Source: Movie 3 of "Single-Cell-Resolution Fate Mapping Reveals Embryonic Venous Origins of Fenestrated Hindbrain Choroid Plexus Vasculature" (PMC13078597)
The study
The authors mark individual endothelial cells (the cells lining blood vessels) in the heads of living zebrafish embryos and follow them, to learn which embryonic vessels supply cells to the blood vessels of the hindbrain choroid plexus and to other nearby head vessels.

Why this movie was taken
It follows one marked cell continuously, complementing experiments in which marked cells were only checked about a day later. The embryo carries KI(etv2-2A-Gal4);Tg(UAS:Kaede), with no mutation or drug treatment mentioned. Endothelial cells make Kaede, a protein that switches from green to red fluorescence under 405 nm light. Green is unconverted Kaede; the converted form appears magenta here, and overlap with green can look whitish. A cell in the middle cerebral vein (MCeV) was converted just before filming. Live confocal imaging at 28.5°C, single panel, one frame every 10 min, from about 45 to 55 h post fertilization. No scale bar or clock is visible in the supplied frames; the view is not stated for this movie.

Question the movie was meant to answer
What does the marked cell do over time, in position, shape and division, relative to the surrounding vessels?

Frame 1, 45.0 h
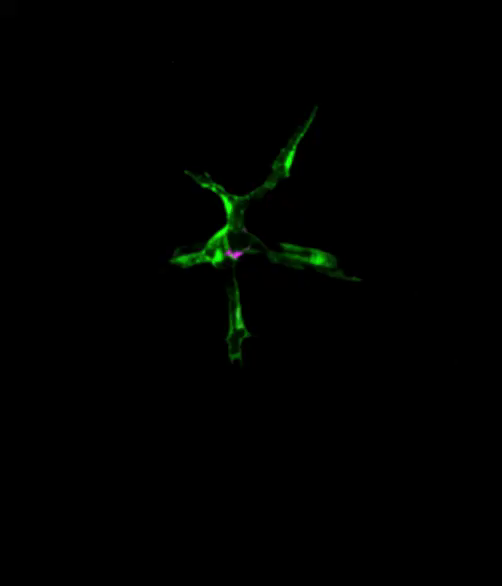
Endothelial cells line the embryo's head veins and also build new ones: they can migrate along existing vessels, exchange neighbours, divide, or sprout, and veins commonly supply cells to later brain-surface vessels. The middle cerebral vein (MCeV) is a candidate source for the hindbrain choroid plexus, whose vessels support a tissue that secretes cerebrospinal fluid. Because photoconverted Kaede persists and passes to daughters, this experiment can ask whether one MCeV cell stays, moves into another vessel or divides.

At 45 h the marked cell occupies a junction of several vessels. The two side arms are probably the paired MCeVs, and the midline vessel running away from the fork is probably the growing dorsal longitudinal vein, though the view is unstated. Paired bright walls around a dim centre suggest that parts of these vessels already have lumens, while the midline vessel narrows to a thread beside the marked cell and bears short spikes at its far end, as remodelling or sprouting vessels do. Converted Kaede fills a compact, lobed body, with fainter converted signal along the opposite edge of the junction, perhaps thin extensions wrapping the lumen. There is no sign yet of two separate daughters. Dark gaps may be vessel cells expressing little Kaede.

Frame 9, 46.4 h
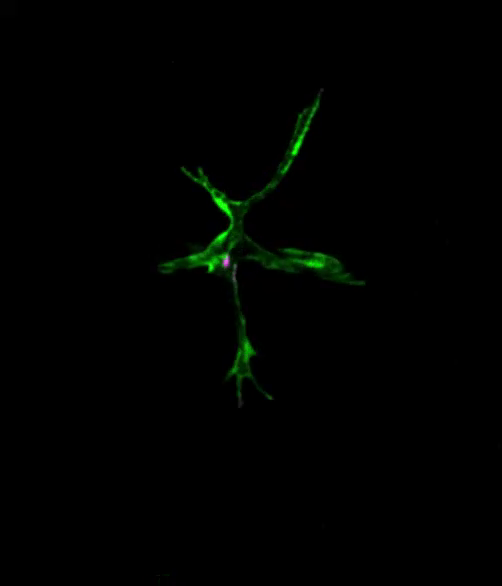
The marked cell is reorienting from the MCeV junction toward the midline vessel, as an endothelial cell does when it migrates along an existing tube. Its converted body first draws in from a broad shape across the junction to one side, while the faint signal on the opposite edge fades, probably as extensions retract. From about 45.7 h it elongates along the midline vessel's axis, and by 45.9 h a dim process reaches into that vessel. By 46.4 h the process looks separate from the bright body. A thin, dim bridge could still join them; division is possible, but the unequal pieces and lack of a clear rounded stage don't establish it.

The midline vessel is meanwhile advancing: its bright cell body moves away from the junction, branched filopodia lengthen at its front, and its base stays slender. Pulling by these leading cells, perhaps guided by VEGF, may draw the marked cell in behind them. The side arms keep much the same layout, so whole-embryo drift alone cannot explain this.

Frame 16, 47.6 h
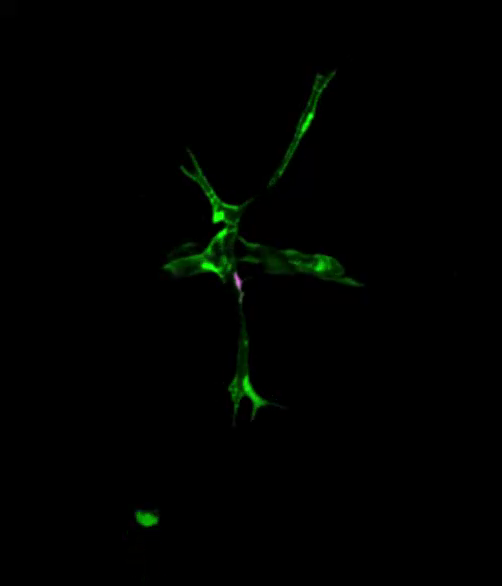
The marked cell has left the MCeV junction and moved into the base of the midline vessel. At 46.6 h its body runs into the process that had reached ahead, and by 46.8 h it is a single spindle along the vessel's axis. The two pieces at 46.4 h were therefore probably body and leading process, not daughters. Its move takes about 20 to 30 min; then it slows, staying just beyond the junction, and by 47.6 h a faint converted process points toward the tip. It probably pauses while gripping its neighbours through cell junctions.

Ahead of it, the bright leading cell shifts toward the front and the filopodia rearrange into new branches. The distal stalk widens, with paired walls around a dim centre, perhaps an early lumen, while its base stays thin.

One of the two branches at the far side of the junction thins to a gap, from regression or weak Kaede. A compact, unconverted cell approaches separately, changing shape; its identity is uncertain.

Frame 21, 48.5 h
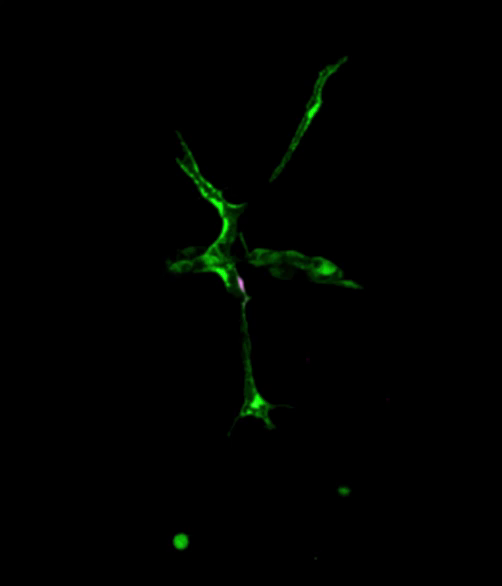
The marked cell is anchored just beyond the MCeV junction while probing along the midline vessel. Its faint converted process lengthens toward the tip until about 48.0 h, has a small bead at its end at 48.2 h, then shortens to a stub, while the body barely advances and stays single. The cell probably extended a protrusion along the stalk and withdrew it without its body following. There is no sign of division.

The leading cell continues forward: its bright body moves into the extreme tip and the prongs draw together into a compact, filopodia-bearing front. The stalk slims behind it, perhaps stretched, so the early lumen suggested before is not yet stable.

At the junction, a compact unconverted cell flattens along the wall, and another extends beside the marked cell, perhaps a follower. One MCeV arm now joins only by a faint strand, through remodelling or weak Kaede.

The isolated cell wanders, then rounds up, rather than steadily approaching; it could be a motile blood-lineage cell. A second, much smaller and dimmer signal appears from about 48.3 h and doesn't move, so it needn't be the same cell type.

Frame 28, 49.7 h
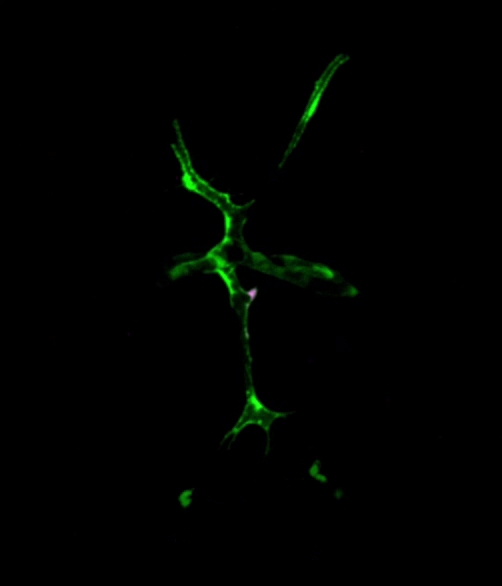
The marked cell is holding its place near the base of the midline vessel and turning partly out of line with it. From 48.9 h its spindle shortens into a compact wedge, edges slightly farther along, and by 49.7 h points sideways from the wall. Faint converted signal in the stalk suggests that a thin process still reaches toward the tip. The cell may be testing a second direction, but this isn't yet a sprout, and it stays single.

Beside it, unconverted walls now flank a dim centre, so a lumen may be extending into the vessel base. The leading cell hardly advances, but spreads its front into filopodia-bearing prongs.

At the junction, a thin wall lengthens and rejoins the detached-looking MCeV arm, which argues against regression. An unconverted cell body slides outward along the far branch.

The isolated cell's earlier rounding was probably mitotic: it becomes lobed at 48.9 h, and by 49.2 h two motile cells separate, consistent with dividing macrophages.

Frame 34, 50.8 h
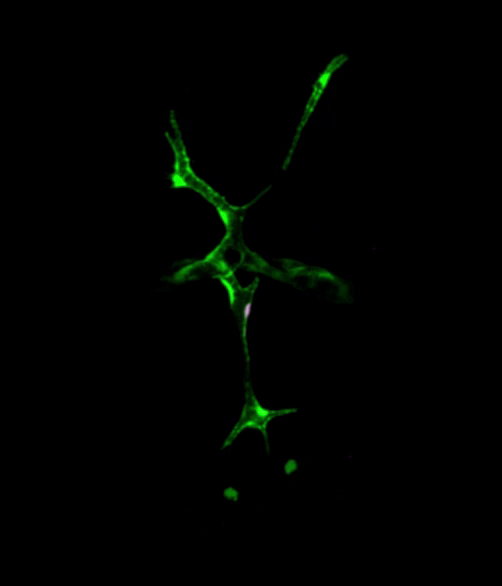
The marked cell has resumed its move into the midline vessel, so its sideways turn did not become a change of course. It stays a wedge until about 50.1 h, stretches back into line with the vessel by 50.4 h, then its body slips toward the tip by 50.6 h. An unconverted-looking spur remains behind, pointing back toward the MCeV. It may be a neighbour's process exposed as the body leaves, or the marked cell's own thin tail with too little converted Kaede to see. The cell remains single.

The leading cell again holds position, but its filopodia consolidate into a few sturdier prongs. Both presumed macrophages draw nearer, though neither touches it. In other zebrafish vessels, macrophages can help sprouts join.

Beyond the junction, a thin process lengthens steadily from about 50.3 h toward the detached vessel segment, narrowing the gap without visibly closing it. It probably grows along weakly expressing cells or toward a true reconnection. Meanwhile, that segment's bright cell body slides away from the gap.

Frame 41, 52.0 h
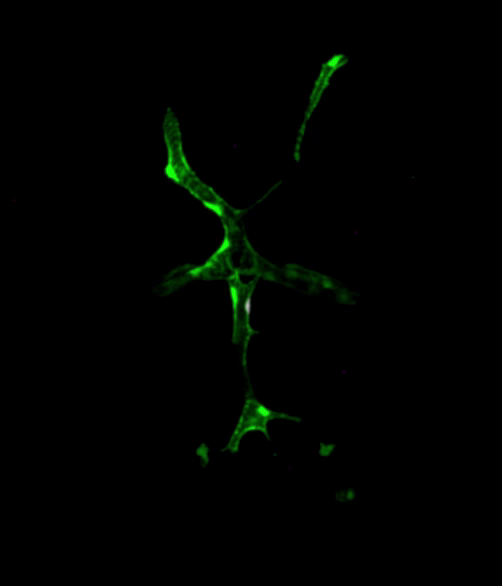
The marked cell is settling into the wall of a widening vessel base, so its last advance was a single short step. Its body stays near the same level and swings into line with the wall as a slim strip, with little change in length, and remains single. Unconverted Kaede has built up until it outshines the converted form there, so the cell is probably still making new Kaede, and its thin processes will be harder to trace.

Opposite it, the unconverted follower extends toward the tip, most clearly from 51.3 h, ending in a blunt, broad front by 52.0 h. With the marked cell in one wall and the follower in the other, the dim space between them probably marks a lumen advancing from the MCeV, though no flow is shown. The spur behind the marked cell now meets the junction wall, so it looks like part of the vessel's side. A small side spike appears ahead of the marked cell, while the stalk beyond stays thread-thin.

The leading cell holds position as its prongs broaden at their bases. The presumed macrophages shift to flank it without contact. A faint signal returns from about 51.7 h where the earlier dim, stationary one had faded, so it is probably the same cell rather than a new arrival. The far gap remains open because the detached segment's end draws back; reconnection isn't progressing.

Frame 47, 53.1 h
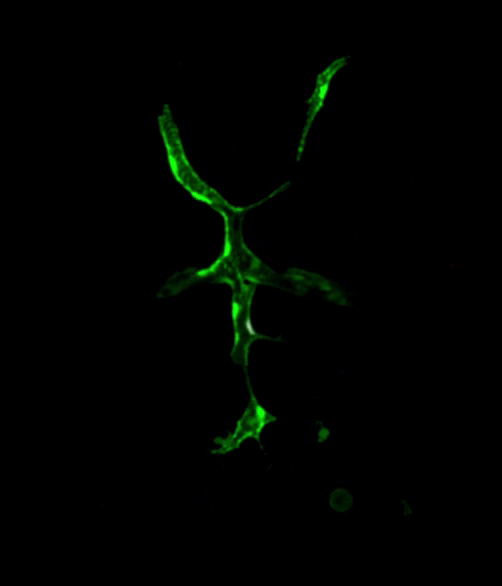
The marked cell is moving up the midline vessel again, toward a new side branch. It holds its level until about 52.4 h, then slides tipward, mostly after 52.7 h. By 53.1 h its front curves into the base of the side spike, which has grown into a slender filopodium-like process. The marked cell probably makes this process, with too little converted Kaede to show, though a neighbour could own it. It remains single.

Opposite it, the follower's body and blunt front advance too, so the two-walled part of the vessel lengthens and the thread ahead shortens. At the MCeV junction, a small dark opening shrinks as the walls rearrange.

A presumed macrophage reaches a leading-cell prong at about 52.5 h and overlaps it by 53.1 h, perhaps only at a different depth. The opposite prong retracts. The stationary third cell swells in place into a pale, hollow-looking sphere with a bright cap, and the cap fades by 52.9 h. That fits a cell stretched around a large vacuole or engulfed body better than a cell rounding for mitosis, which the earlier motile cell did as a smaller, evenly bright ball.

Across the far gap, the thin process lengthens slightly and the detached segment's bright cell body slides back toward it, so reconnection hasn't been abandoned.

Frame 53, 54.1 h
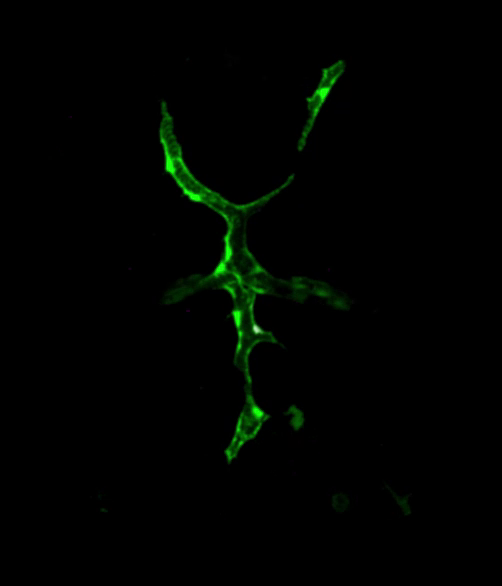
The marked cell is turning from migration along the midline vessel toward building a side branch. Its body shortens from a curved strip into a compact wedge at the branch base by 54.1 h, while the filopodium-like process broadens, mainly after 53.4 h, into a flared sprout with a thin tip. The body gathering where the sprout widens strengthens the idea that the marked cell makes it, although the sprout itself shows no clear converted Kaede and a neighbour could contribute. The cell remains single.

The opposite follower barely advances. The thread ahead thickens near the leading cell from 53.8 h, perhaps as material returns to the stalk, while that cell's prongs condense into one narrow front.

Far to either side of the midline, two new Kaede-positive structures come up at the same level, just beyond the leading cell's front. The one on the side branch's side grows into a spiky body with a thin process pointing toward the midline; the other is only a small spot. They are probably tips of the paired posterior cerebral veins (PCeVs), which the dorsal longitudinal vein joins at about 54 h in other embryos (PMC7840183).

The presumed macrophage crosses the leading cell, emerging on its other side at 53.6 h, then joins or overlaps its partner, so it was passing, not forming a lasting bridge. The hollow sphere shrinks and dims without dividing. Across the far gap, the thin process thickens and advances, but the detached segment's end draws back, so they remain apart.

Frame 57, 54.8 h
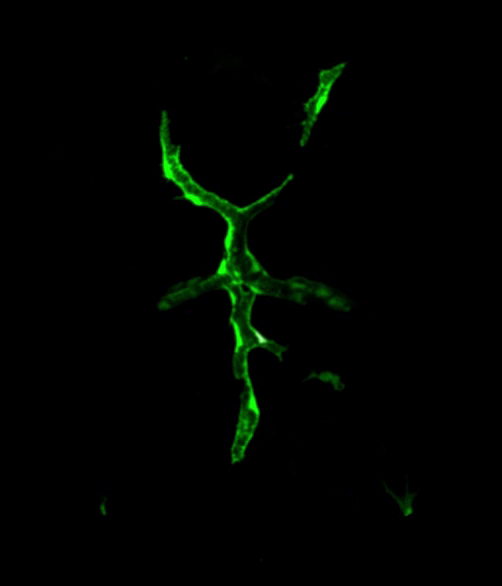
The marked cell is moving into the wall of the side branch's base, so it has changed course from the midline vessel to a new sprout. Its compact body holds at the branch base until about 54.3 h, stretches obliquely along the branch's wall by 54.5 h, then its outer end edges outward by 54.8 h. The sprout's tip stays ahead of the body throughout, so the marked cell's body lines the base rather than leading the front. The branch's thin tip retracts and is replaced by a blunt, forked front, while paired walls behind it may mark a forming lumen. The cell remains single: over about 10 h it has left the MCeV and probably helped build a neighbouring vessel without visible division.

The follower's blunt front advances as the leading cell narrows and extends backward, nearly closing the thread-thin stretch between them. The two tubes are probably preparing to join, although a continuous lumen isn't shown. At the MCeV junction, the small opening enlarges again, so its earlier shrinkage wasn't permanent.

The presumed PCeV tip on the branch's side brightens and spreads several filopodia-like prongs toward the midline, still far from either midline sprout. The presumed macrophages leave the leading cell and move up beside the side branch; by 54.8 h they overlap in one lobed shape with a process reaching toward the branch tip. The hollow sphere fades out after 54.3 h. The far gap stays open.

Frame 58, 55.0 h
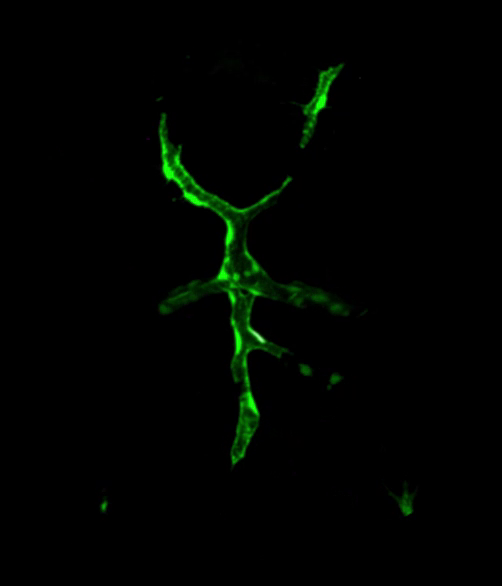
The marked cell is flattening into the side branch's wall rather than leading its front. Within 10 min its converted body goes from a short wedge to a slim rod. Its outer end stays about where it was while its rear extends back to the corner with the midline vessel, so the cell now lines the branch's base. The branch walls ahead remain paired, and one prong of the forked tip draws in without a clear advance, consistent with an early lumen. Whether the marked cell or neighbours form that tip is still unresolved.

At 55 h the marked cell remains single, in a vessel beyond the MCeV junction: it changed position, shape and direction without visible division.

The follower and leading cell remain linked by a thin wall, with the wider tubes still unjoined. The lobed motile shape near the branch becomes two rounded bodies. Each is about as bright as one of the two macrophages before they overlapped, so this is most simply the pair separating, not a division; one lies near the branch tip without touching it.

The presumed PCeV tip on that side shortens its longest prong and becomes compact and brighter, with several prongs, still well short of the branch. The far gap persists.

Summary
Embryonic veins can act as cell sources: endothelial cells leave an existing vessel, migrate along its neighbour and help build new tubes. At 45.0 h the marked cell sat at the MCeV junction, from which a midline vessel, probably the dorsal longitudinal vein, was growing. By 46.8 h it had stretched into that vessel's base. It then alternated pauses with short advances: it probed ahead and withdrew around 48 h, turned partly sideways by 49.7 h, and stepped forward again at about 50.5 h. Twice, at 46.6 and 50.6 h, its body slid along the vessel after a converted process had already reached ahead.

Meanwhile the leading cell extended filopodia and drew the stalk out to a thread, then stopped advancing from about 49 h. From about 51.3 h an unconverted follower advanced opposite the marked cell, and the base widened between their walls, probably around a lumen. From about 52 h a side spike grew into a sprout. The marked cell gathered at its base by 54.1 h and lay flat along its wall at 55.0 h. The follower and leading cell drew together, but a continuous lumen wasn't shown.

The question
The marked cell moves out of the MCeV junction, along the midline vessel, and finishes at the base of a new side branch. It changes from a compact, lobed body (45.0 h) to a spindle (48.5 and 50.8 h), a wedge (54.1 h) and a slim rod (55.0 h). It remains single; the two pieces at 46.4 h rejoined by 46.8 h.

The movie clearly answers position and body shape, and shows no division at 10 min sampling. It answers only partly how the cell fits among its neighbours, because its boundaries and thin processes are hard to resolve, increasingly so as new unconverted Kaede builds up in it. If the midline vessel is the dorsal longitudinal vein, the cell has entered a vessel counted as part of the hindbrain choroid plexus vasculature in other work (PMC7840183). The side branch's identity is unproven, no link to the plexus's other vessels is shown by 55 h, and one cell cannot show how common this route is.

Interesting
1. The side sprout arises from the stalk, behind a leading cell that has stalled and is condensing its prongs into one narrow front (about 52 to 54 h). At about the same time, spiky Kaede-positive tips, probably of the paired posterior cerebral veins, appear far to either side, and the larger one, on the sprout's side, points prongs toward the midline. In other embryos the dorsal longitudinal vein joins these veins at about 54 h (PMC7840183), so the sprout may be part of that connection. The timing is clear but the link is a guess, and no contact is seen. Filming on past 55 h, or laser-ablating the lateral tip, would test it.

2. The widened base and the leading cell's hollow-looking segment approach across a thread, suggesting two lumens forming separately before joining. I'm moderately confident about the shapes but less so about the lumens. Microangiography, with junction and apical-membrane reporters, would show whether they connect and carry flow.

3. Two motile Kaede-positive cells, apparently the daughters of one cell that rounded up and divided at about 48.5 to 49.2 h, gather near the leading cell from about 50.8 h and lie beside the side branch at the end. They may be macrophages, since early myeloid cells depend on etv2 in zebrafish (PMC2654924), and may sense the sprouts, or they may be passing by chance. Their identity and influence are uncertain. An mpeg1 reporter, macrophage depletion and sprout counts would test both.

